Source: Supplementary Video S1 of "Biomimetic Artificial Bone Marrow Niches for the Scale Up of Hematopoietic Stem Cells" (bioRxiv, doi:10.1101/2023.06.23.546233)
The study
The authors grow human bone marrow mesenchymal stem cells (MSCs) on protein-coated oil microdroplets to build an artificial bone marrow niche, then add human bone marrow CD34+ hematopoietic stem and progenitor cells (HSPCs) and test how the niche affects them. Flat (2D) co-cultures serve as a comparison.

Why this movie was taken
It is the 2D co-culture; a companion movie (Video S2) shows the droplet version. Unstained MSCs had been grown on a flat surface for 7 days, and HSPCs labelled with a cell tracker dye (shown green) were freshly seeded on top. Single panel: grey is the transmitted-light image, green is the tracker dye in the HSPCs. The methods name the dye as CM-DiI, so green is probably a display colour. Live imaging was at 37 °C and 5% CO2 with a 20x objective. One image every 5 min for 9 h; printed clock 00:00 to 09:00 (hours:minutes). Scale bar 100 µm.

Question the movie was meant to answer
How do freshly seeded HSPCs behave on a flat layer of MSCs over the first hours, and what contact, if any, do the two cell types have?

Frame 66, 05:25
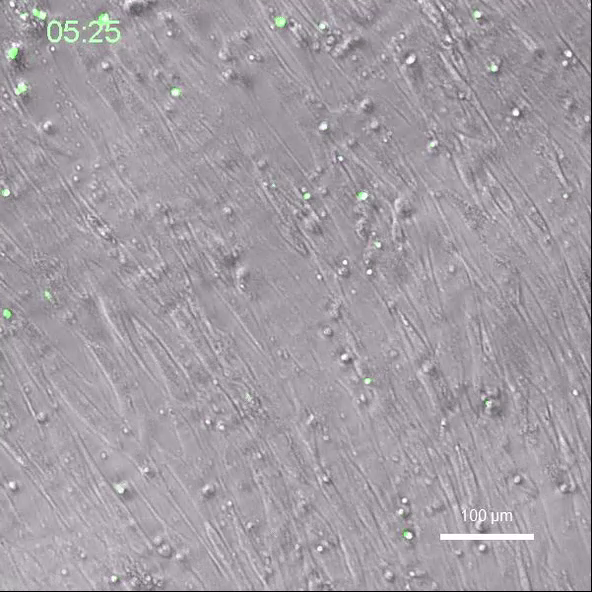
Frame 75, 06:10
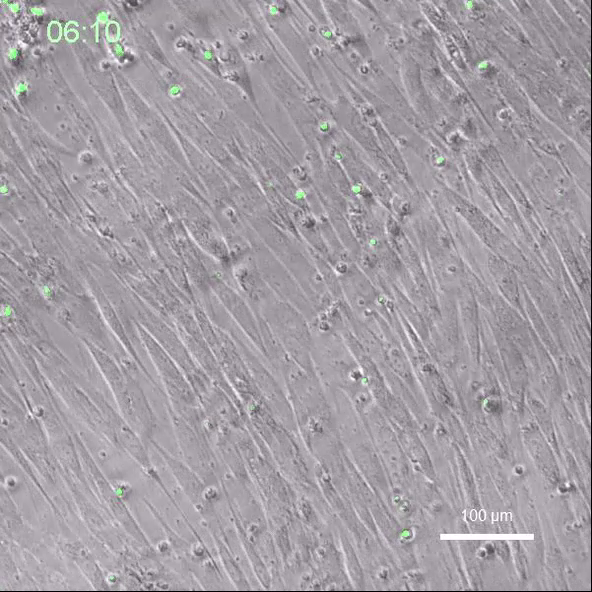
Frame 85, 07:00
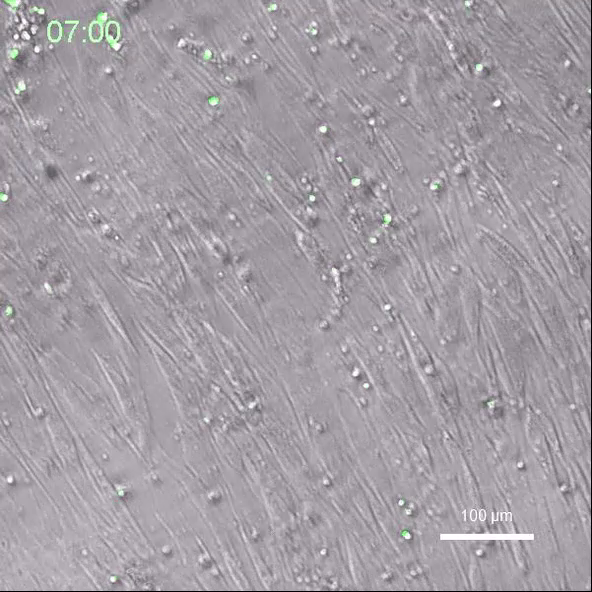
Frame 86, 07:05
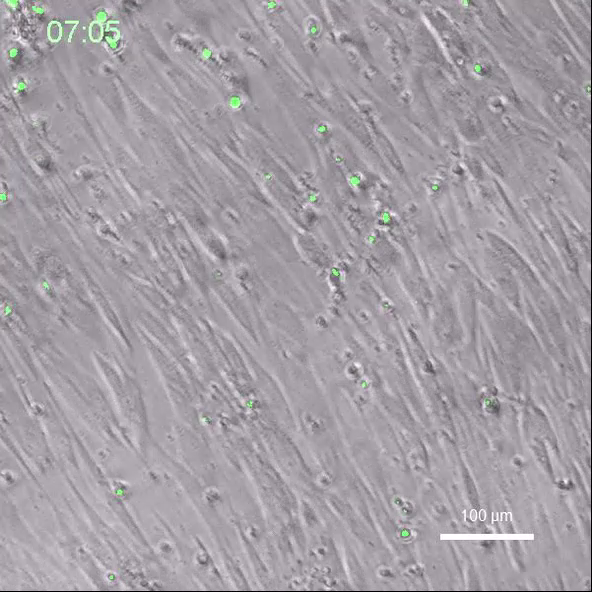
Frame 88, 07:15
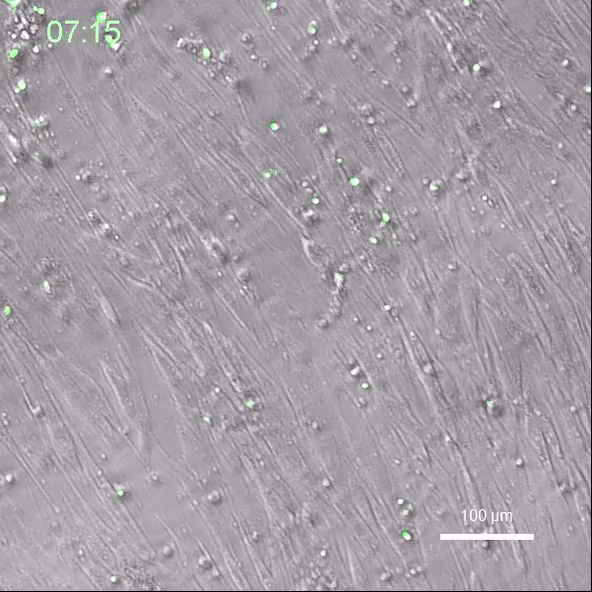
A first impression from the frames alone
Tracker in a granular body gathers from faint specks into one bright spot within about 15 minutes. Seen: an unlabelled irregular body turns granular by 06:25. Several tracker specks are visible by 06:35-06:40 and one strong spot by 06:50-06:55, without a focus change according to note 12; the spot persists at 07:05. Fragmentation of a dying HSPC would be expected to spread dye, whereas this looks like gathering. Inference: possibilities are a flattened or fragmented HSPC rounding up, engulfed labelled material being collected inside an MSC or a phagocyte, or an HSPC coming into view from within the clump. Established: stromal cells and macrophages can take up dying cells, and lipophilic dyes can move with membrane. None of these is proven here.

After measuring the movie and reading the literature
Some collapsing unlabelled cells turn tracker-bright
In one co-culture movie, six bodies with no visible tracker turned blebby and showed a bright tracker spot at once or within about 15 minutes with no labelled cell seen arriving, while at least two similar bodies stayed dark, so a tracker spot here need not be an intact blood stem cell.

The tests that would settle the cause cannot be run on this file: raw fluorescence, an MSC-only control, a death marker and z-stacks are missing. What follows separates what is seen from what is guessed.

The first reader saw tracker specks in a granular body draw together into one spot. The body and the spot are real. An elongated unlabelled body turns granular at frames 77-79, shows specks at 80-81 and holds a compact spot by 82-84, in one focus state. But the signal appears rather than gathers: displayed green is 0 until frame 79, then 436, 2970, 5135 and 5484, while its spread hardly changes. The nearest green object, 25 px away, stays put and loses 5% of its signal, far less than the new spot gains.

It is not alone. By eye, 6 of 8 clear granular bodies gained a new spot at once or up to about 15 min later; two stayed dark. Some of the six were found through their green, so this count is biased upward. Among bodies picked from transmitted light with green masked, 3 of 5 clear ones lit, or 3 of 9 with ambiguous ones. The automatic version failed: 2 of 40 sites lit, no better than random places, because most sites were moving round cells. Texture rose significantly at only 3 of 9 new-green sites, and not at the original one. The droplet movie showed no such event, a weak test because of haze.

My reading, about 50%, is that some damaged cells take up or expose dye as they bleb. Death, MSC identity and the dye's source are untested. Two rivals remain open: dim dye already present but hidden by a display floor of exactly zero, then concentrated by rounding (25%), and a labelled HSPC uncovered or landing (13%). The dark granular bodies argue against plain autofluorescence.

The paper does not report this. It cites the movie as evidence of interaction and names CM-DiI. Figures 5-7 and Supplementary Fig. S7 do not plot it; dead MSCs shown in green there belong to separate viability assays.

DiI transfer and DiI in dead cells are already known problems (PMC10353338). What remains is the timing, in six bodies of one movie. It is a caution: a tracker-bright object in this movie is not necessarily an intact HSPC. It is not evidence of a new process.

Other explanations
1. Dim dye already in the cell, below the display floor, concentrated by rounding (25%). For: background is exactly 0; cells contract. Against: the spot reaches whole-labelled-cell brightness. Cannot be excluded without raw data.
2. A labelled HSPC uncovered, landing or refocused beside a collapsing body (13%). For: spot area (about 90-100 px) matches labelled cells (median 67-89); some spots are round and eccentric. Against: widefield light passes a thin MSC; focus stable at f75-84; repeated coincidence with collapse.
3. Autofluorescence or bleed-through (8%). Against: two equally granular bodies and 76-97 unlabelled round objects per sampled frame stay dark.
4. Engulfed HSPC material collected in an MSC or phagocyte (4%). Against: no visible specks before the collapse, no visible donor loss.
Redistribution of already visible specks: rejected.

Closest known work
Nearest, opened (keyword passages): PMC10353338, DiI versus GFP in labelled tumour cells and zebrafish xenografts; it infers DiI transfer to unlabelled cells and retention in dead cells and debris. Same: DiI-type signal does not equal a live labelled cell. Different: tumour cells, no time-lapse of an unlabelled cell becoming bright as it collapses. Left as new: only the timing, in 6 bodies of one movie, in an HSPC-MSC co-culture. Not opened, abstract only: PMC5699187 (lipophilic dyes confound vesicle uptake), PMC13030966 (MitoTracker passes to unlabelled neurons), PMC3599614 (nuclear dyes in dying neurons over time). Searches 20, 21, 27-29, 32, 33, 35 found no closer report.

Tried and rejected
Gathering of visible specks: rejected. Arrival of a visible labelled cell: nearest green objects 25, 49, 77 and 107 px away at the last frame measured before onset in the four late cases. Focus change: excluded for this event. Collapse as a general predictor of green: not shown; 2 of 40 detector sites lit by the automatic criterion, 3 of 5 clear or 3 of 9 granular bodies by eye (the green mask was visible, so the reading was not fully blind). Texture test: 3 of 9 sites significant, 6 of 9 not. First motility detector found almost no unlabelled cells and was discarded, replaced in a check. New spot at x359,y381 (f44) set aside as probably a moving labelled cell. Edge bodies near x=7 (f57, f100) lit about 45-55 min after nearby texture changes and were not counted.

